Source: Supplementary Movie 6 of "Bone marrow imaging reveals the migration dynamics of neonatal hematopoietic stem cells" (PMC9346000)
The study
The authors film endogenous blood-forming (hematopoietic) stem cells in the tibia of living, isoflurane-anaesthetised mice, adult and neonatal. A long-wavelength two-photon laser images through exposed bone without drilling. In Hlf-tdTomato knock-in mice, tdTomato is driven by the stem cell marker gene Hlf; the brightest cells (tdTomato-hi) are treated as stem cells, dimmer ones as including progenitors.

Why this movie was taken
It looks at the bone cavity of an undrilled tibia in a postnatal day 2 (P2) knock-in mouse, where blood vessels pass through the bone. It is a time-lapse of Z-stacks, one every 5 min for 2.5 h; no clock is visible in the frames supplied. Red is presumably tdTomato and green presumably bone second harmonic signal; the legend does not state the colours, or whether a vessel dye is shown. Not all red need be labelled cells, as background signal is possible. In general, fields were about 600 × 600 µm with 5 µm Z-steps; this movie's scale and displayed depth are not given.

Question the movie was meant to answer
What do tdTomato-hi cells in the neonatal tibial bone cavity do over time, and does their position change?

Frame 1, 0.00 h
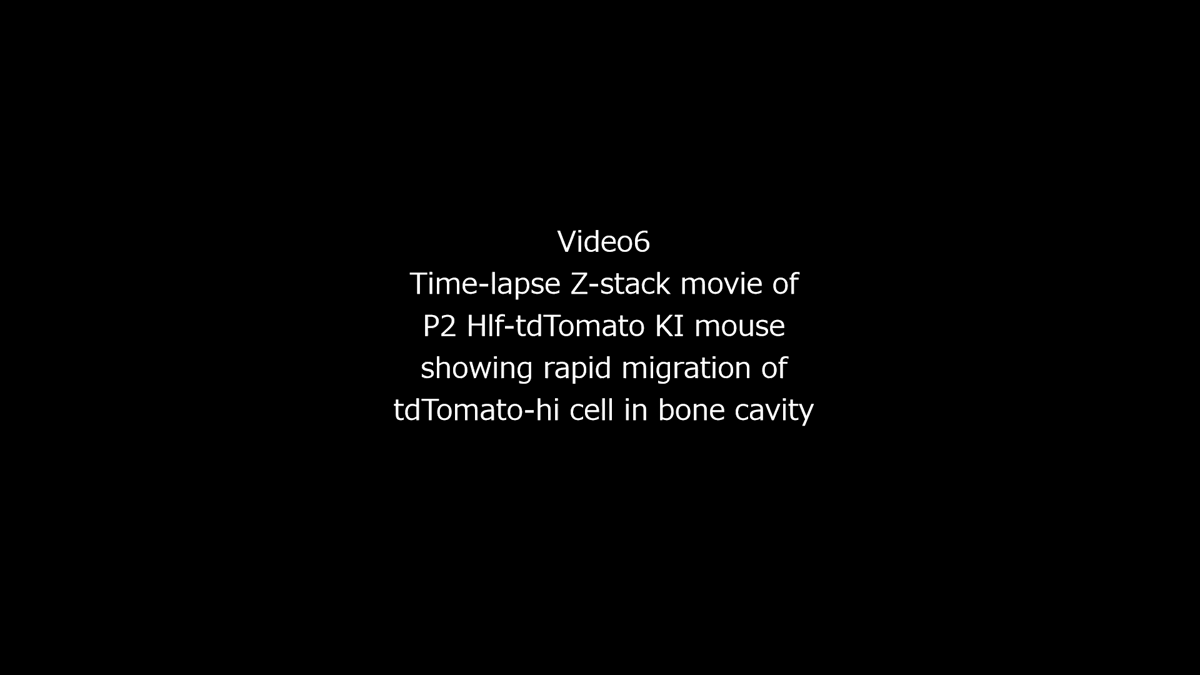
The system is the tibia of a two-day-old mouse, at an age when the skeleton is only beginning to take over blood formation. In mice generally, the fetal liver houses most hematopoietic stem cells before birth, and these cells seed the marrow through the circulation around birth, entering where vessels penetrate the developing bone. Known work on homing describes stem cells following CXCL12 through their receptor CXCR4, gripping endothelium with integrins such as VLA-4, and crawling by actomyosin contraction. Adult marrow stem cells, by contrast, are largely quiescent and tend to stay near perivascular cells that supply CXCL12 and stem cell factor.

Here tdTomato reports activity of the Hlf locus, so the brightest cells are probably stem cells, while dimmer ones may include progenitors. The experiment asks whether tdTomato-hi cells in a vessel-traversed cavity hold their position or travel over 2.5 h. A moving cell could be crawling through tissue or along a vessel wall; free blood flow would carry a cell out of view well within one 5 min interval.

No tissue is visible yet, so the state of the cells is unknown. The opening title announces "rapid migration" of a tdTomato-hi cell, which is the authors' conclusion and remains to be tested against the images.

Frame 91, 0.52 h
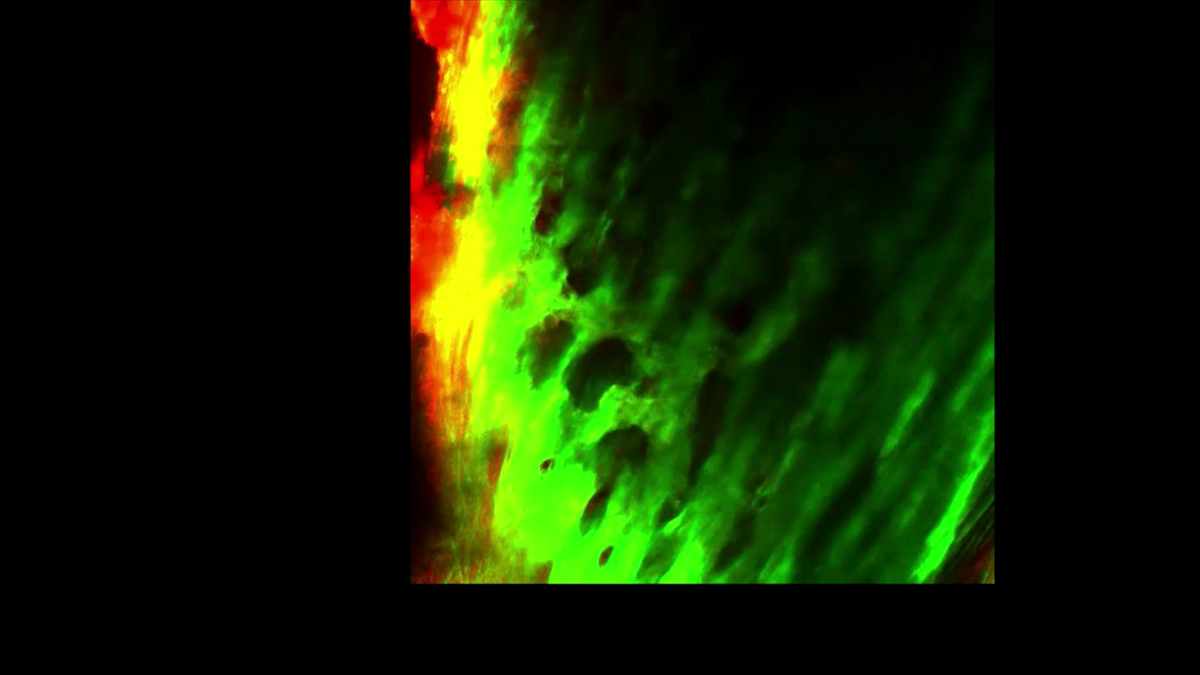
The newborn tibia is still an open, porous tissue, with pockets of soft tissue enclosed by a collagen-rich matrix. The presumed second harmonic signal, which comes from ordered fibrillar collagen, outlines several rounded and elongated cavities near the bright bone margin, and streaks of matrix run roughly parallel through the deeper or dimmer region. In growing bone generally, osteoblasts lay down collagen while osteoclasts resorb it, and invading vessels occupy the spaces left between. These cavities are therefore plausible routes for blood and blood-forming cells, although no vessel wall or flow can be identified here.

The strong signal in the tdTomato channel along the margin is broad and partly fibrous rather than cell-shaped, so it is probably background from soft tissue such as periosteum or muscle. Inside the cavities that signal is only faint and diffuse, with no clear tdTomato-hi cell. As this is the first tissue view, migration cannot yet be judged.

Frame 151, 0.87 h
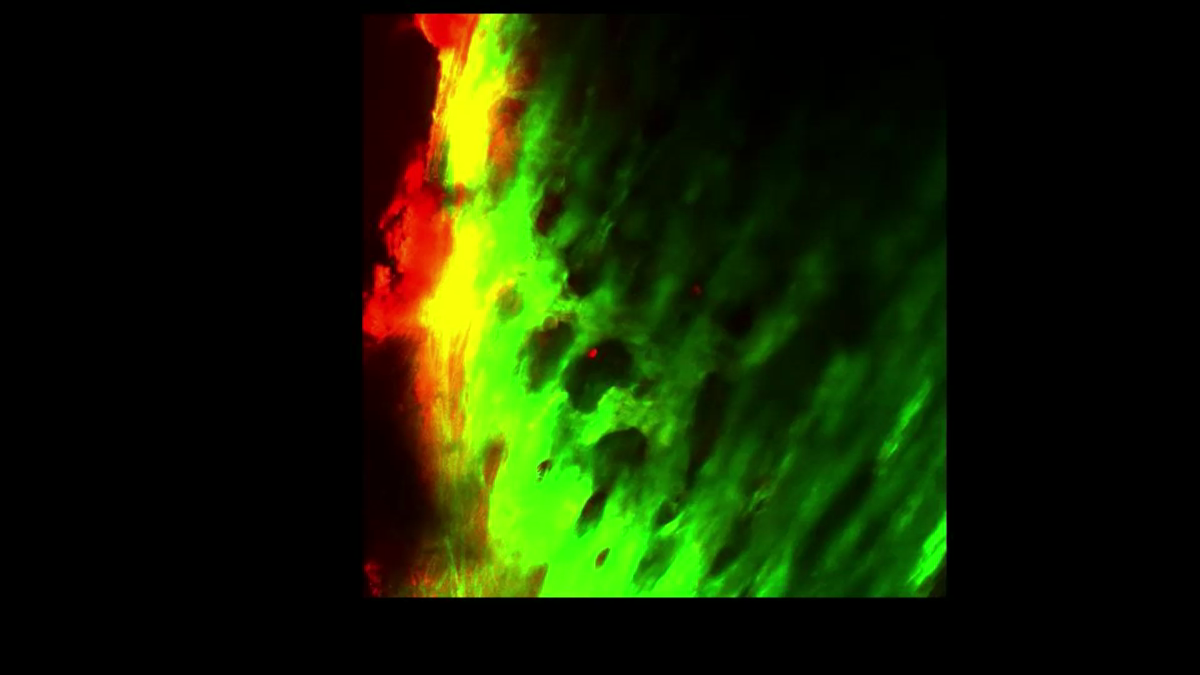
A tdTomato-hi cell, probably a stem cell, has moved into view and then along a bone cavity. No cell is evident there until about 0.70 h, when a two-lobed signal appears over the matrix just outside the cavity. One interval later a compact cell sits at the rim, two to three cell widths away. It then advances by less than a cell width per interval and now lies just inside. The cavity walls keep their shape while the cell shifts against them, so tissue drift does not explain this path.

Fast then slow travel, staying near the wall, fits a cell crawling or held on endothelium, probably by integrin adhesion and actomyosin; free flow would have removed it. The vessel itself is unseen, and the two lobes could be an elongated cell, movement during the Z-stack, or two cells. The surrounding matrix looks the same before and after the cell appears, so the cell probably entered the imaged depth by its own movement. A small refocusing is not excluded, because a dimmer spot deeper in the bone brightens over the same stacks.

That deep spot barely moves, so motility is not shared by every labelled object.

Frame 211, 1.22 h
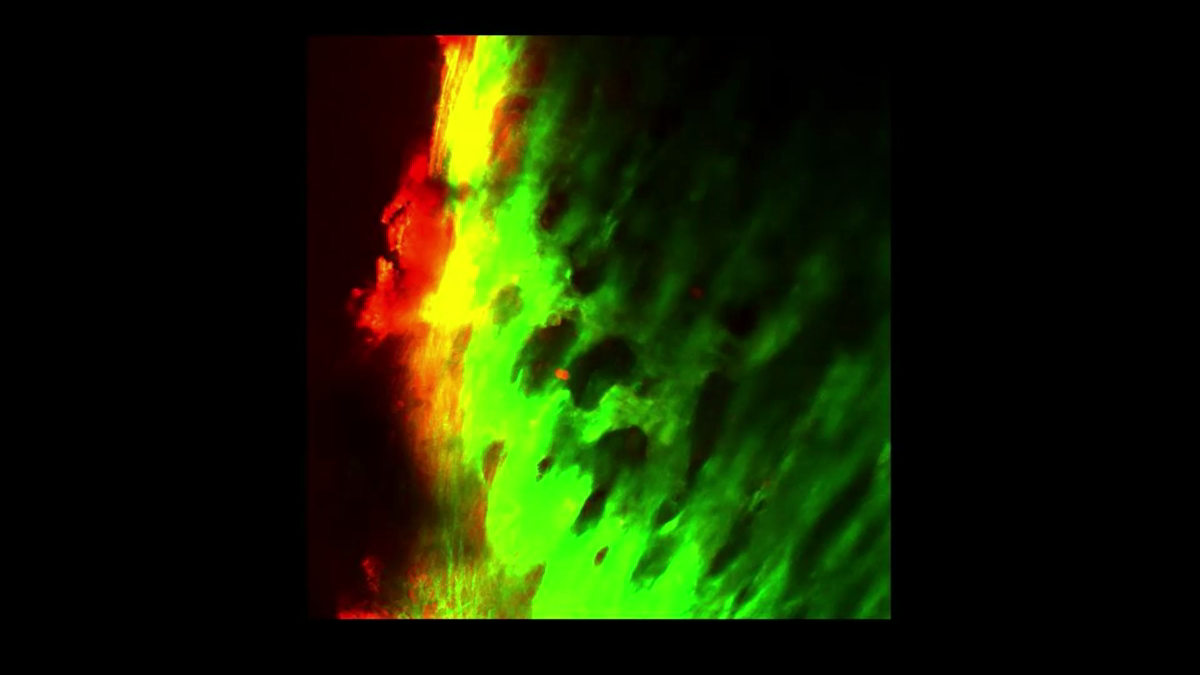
The tdTomato-hi cell switches from a near standstill to rapid travel, then changes direction. It holds at the cavity rim until about 0.99 h, then covers roughly one to two and a half cell widths per stack: along the rim, across the thin matrix partition, into the edge of the neighbouring cavity by 1.16 h, and partly back onto the partition by 1.22 h. If the field spans the usual 600 µm, that is about 12–23 µm per 5 min stack. The cavity walls and the dimmer deep spot hold their relative positions, so the cell itself is moving.

Pausing, speeding up and turning suit amoeboid crawling, probably by actomyosin contraction and changing adhesions, better than passive carriage in steady flow. As it sets off, its signal becomes dim and irregular, splits into two spots astride the partition at 1.10 h, and is two-lobed again at 1.22 h. This could be a cell deforming through a narrow channel, motion during the Z-stack, or two cells. Its overlap with collagen signal suggests a route through, above or below the partition; depth is unresolved, and no guiding vessel or cue is visible.

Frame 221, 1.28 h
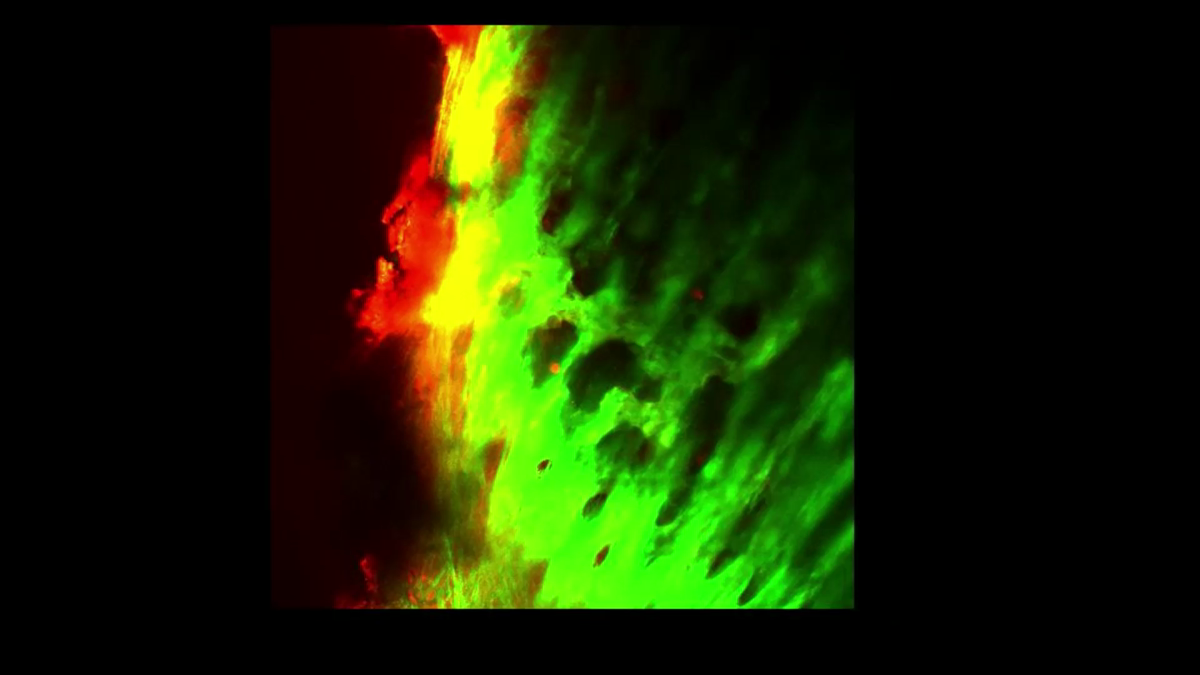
The tdTomato-hi cell reverses a second time, leaving the matrix partition and returning to the partition-side edge of the neighbouring cavity, almost exactly where it was at 1.16 h. It covers about one cell width, slower than its earlier dash. The dimmer deep spot barely shifts relative to the bone margin, so the cell probably moved itself. Several cavities change outline, however, which suggests a slightly different depth is being sampled and makes its exact relation to the wall less certain.

The cell is now a single compact body. Rounding after a turn would fit an amoeboid cell retracting a protrusion and repolarizing, perhaps probing the wall rather than following one steady cue. Two cells overlapping in depth, or one leaving the imaged plane, remain possible.

A faint tdTomato spot appears in an elongated cavity deeper in the bone. It may be a dimmer progenitor, but the depth change could simply have revealed it.

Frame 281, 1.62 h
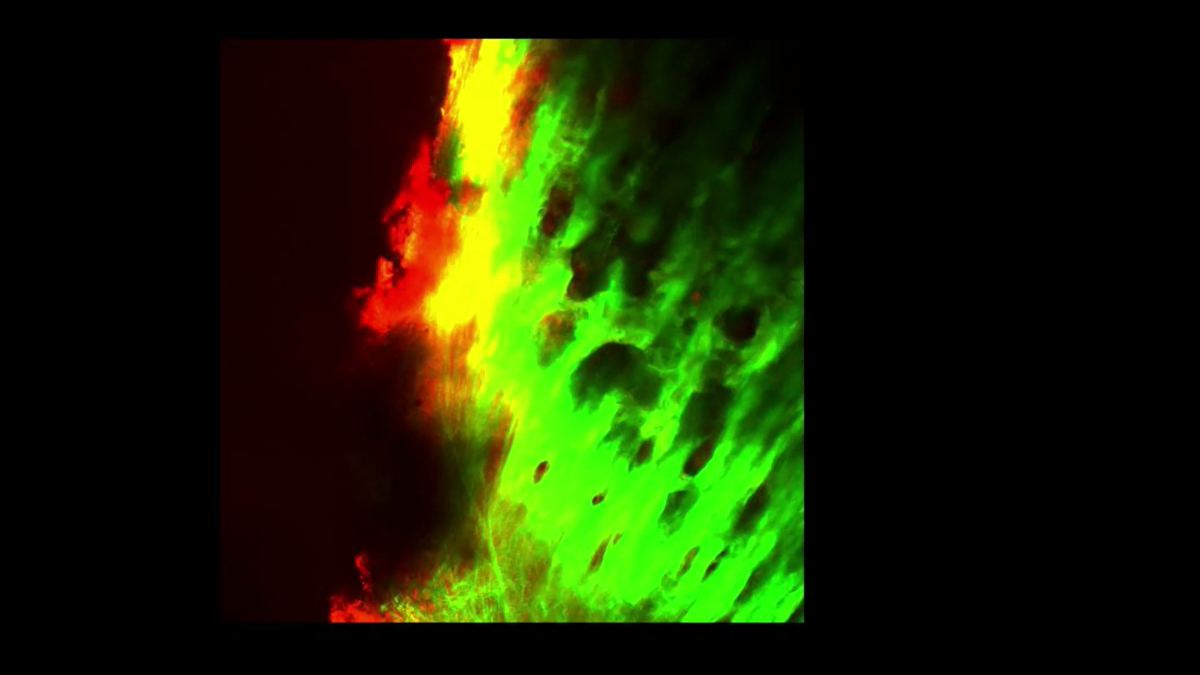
The tdTomato-hi cell settles into a slow phase and then drops out of view. It stays compact in the neighbouring cavity, close to the partition, and shifts about one cell width along that wall by 1.39 h, barely moving after that. This fits a cell re-adhering after its turn, though no vessel wall or adhesion is visible. It dims from 1.45 h, is faint at 1.51 h, and cannot be identified from 1.57 h.

Over the same period collagen signal closes in on the cavity that held the cell, the elongated cavity appears to divide, the lower cavity shrinks and new slits open. Bone would not remodel this way within about half an hour, so a different depth is being imaged. The cell may have been left behind or moved in depth. Loss of Hlf expression is unlikely to explain the fading, since tdTomato is long-lived, and the persisting deep spot argues against general bleaching.

The faint spot I called a possible progenitor vanished by 1.33 h, so that reading is weak.

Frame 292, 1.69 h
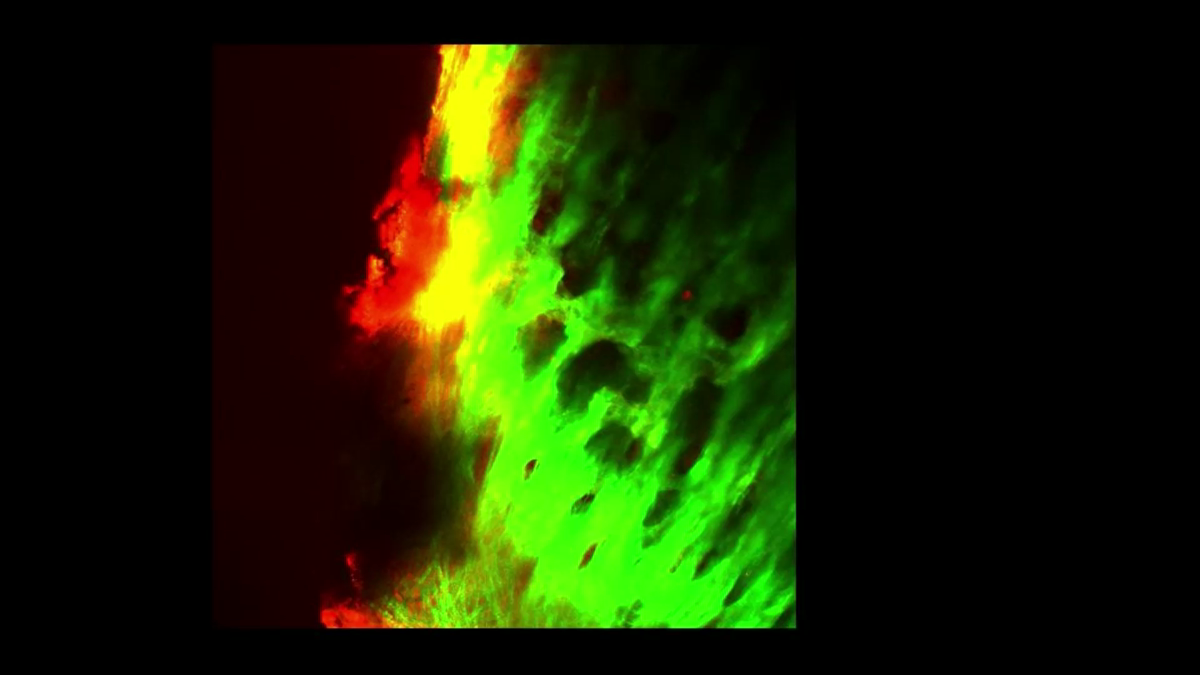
The tdTomato-hi cell does not reappear in the neighbouring cavity or along its partition, so its behaviour cannot be followed here. The bone around it again looks different: the elongated cavity that seemed divided is continuous again, the ragged space beside it opens into a rounder pocket, and several slits in the dense matrix change shape or vanish. Neither osteoclasts nor osteoblasts could reverse a bone partition within minutes, so another depth is being sampled. The matrix pattern now closely resembles that of 1.45–1.51 h, when the cell was still visible.

The cell's continued absence at a similar depth therefore favours its having moved, by crawling in depth or out of the cavity or by entering flow. It could still lie just outside the imaged depth.

The deep tdTomato spot becomes sharper and brighter but keeps its place beside the round cavity next to it. It is probably a stationary labelled cell coming into better focus, rather than one raising Hlf expression, because new tdTomato would accumulate more slowly.

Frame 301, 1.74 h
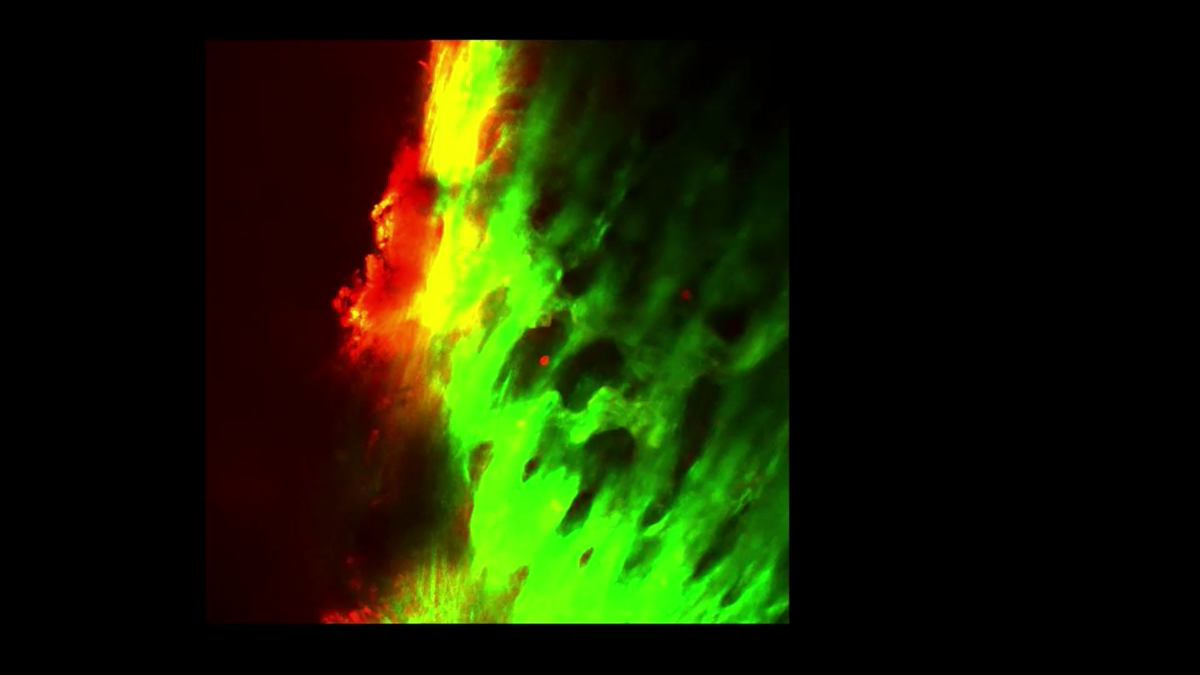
A compact tdTomato-hi cell is back in the neighbouring cavity, about a cell width from the thin partition and close to where the migrating cell faded from view. It is probably the same cell, seen again as the imaged depth changed. The surrounding bone changes far faster than osteoclasts could carve it: this cavity looks longer and wider, and the spaces below the first cavity open into one another. The matrix pattern is now close to that of 1.10–1.22 h, the depth of the earlier dash. The deep tdTomato spot dims slightly but stays beside its round cavity, which also fits a change of depth.

Departure in flow now looks less likely. The cell may have stayed local since its earlier dash, shifting in depth while the imaged plane also moved. Its rounded shape would suit a pausing cell, perhaps held on unseen endothelium or stroma. A second cell arriving through the cavity remains possible, because identity was lost during the gap and one appearance gives no speed or direction.

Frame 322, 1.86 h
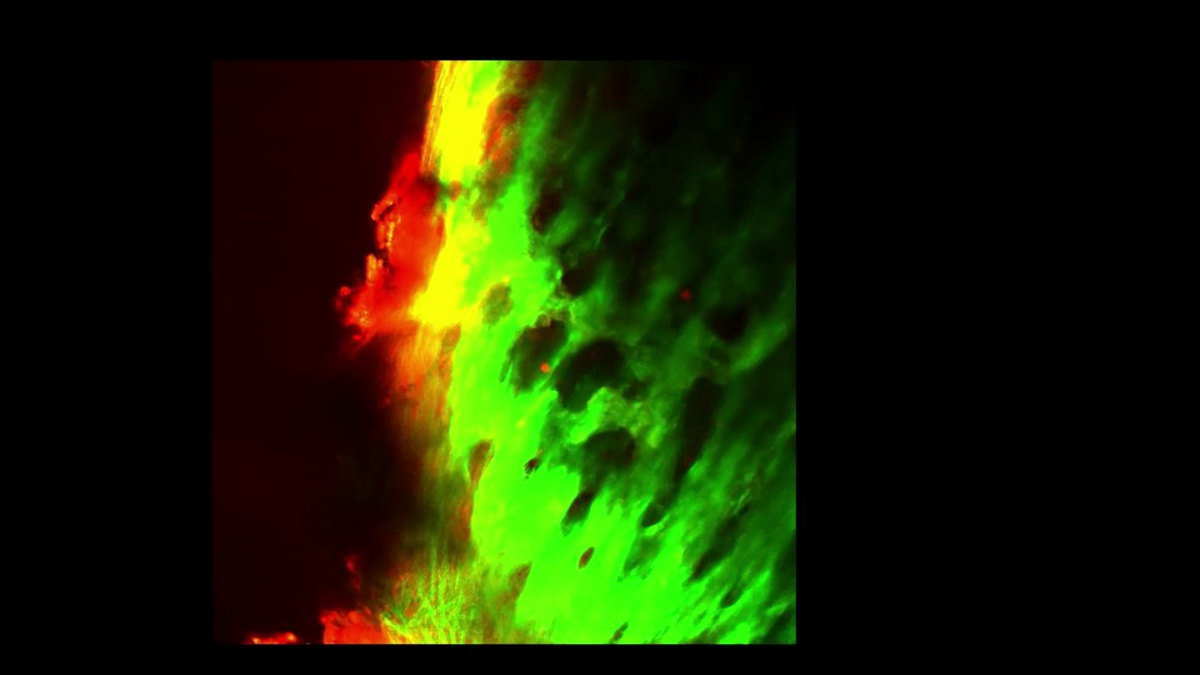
The tdTomato-hi cell stays in the neighbouring cavity and creeps along its wall, so this is a slow, adhesive phase rather than another dash. By 1.80 h it has shifted about half to one cell width against the thin partition, and by 1.86 h it slips a similar distance along the wall. The deep tdTomato spot and the partition keep their places, so gross tissue drift is an unlikely cause, although the cavity's narrow side pocket shrinks, suggesting a small remaining depth change.

Staying in contact with a surface over successive views argues against free flow. It fits a compact cell held on endothelium or stroma while weak actomyosin-driven crawling repositions it, though neither support is visible. The cell now overlaps slightly with collagen signal, so it probably touches the partition or lies just above or below its edge.

This local, slow behaviour makes a return of the same cell a little more plausible, but does not prove it.

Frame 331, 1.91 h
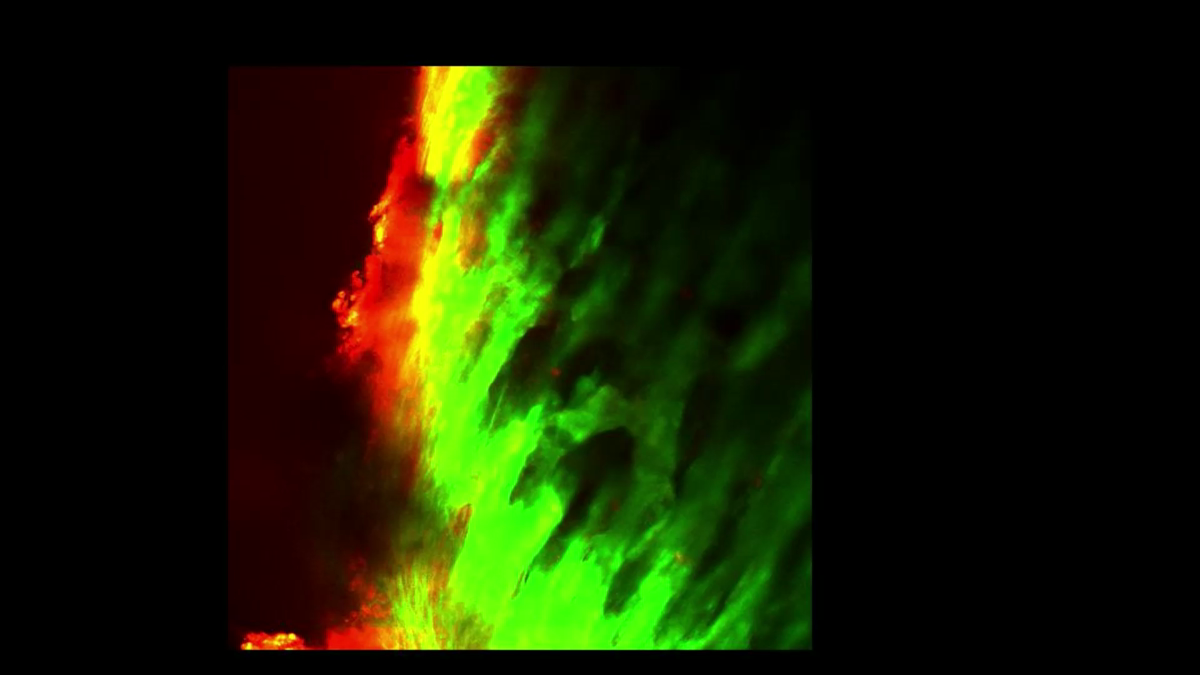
The tdTomato-hi cell probably remains local, now overlying the thin partition toward the first cavity, about one cell width or slightly more from its last position. The deep tdTomato spot keeps its place, so the cell may have crept across the wall. However, the bone is clearly being sampled at another depth: the neighbouring cavity lengthens, the partition's collagen signal weakens, and the lower cavity opens into the spaces beneath it, far faster than osteoclasts could resorb matrix. An obliquely placed cell or a tilted tissue could therefore account for some of this small step.

Both the cell and the deep spot dim together, which points to focus rather than falling Hlf expression. If the step is real, it fits slow adhesive crawling, perhaps retracing the earlier route over the partition, and not a second dash.

Faint tdTomato spots also appear in the lower cavity and near the matrix below it. They may be dimmer progenitors or background exposed by the depth change; their arrival by migration is not shown.

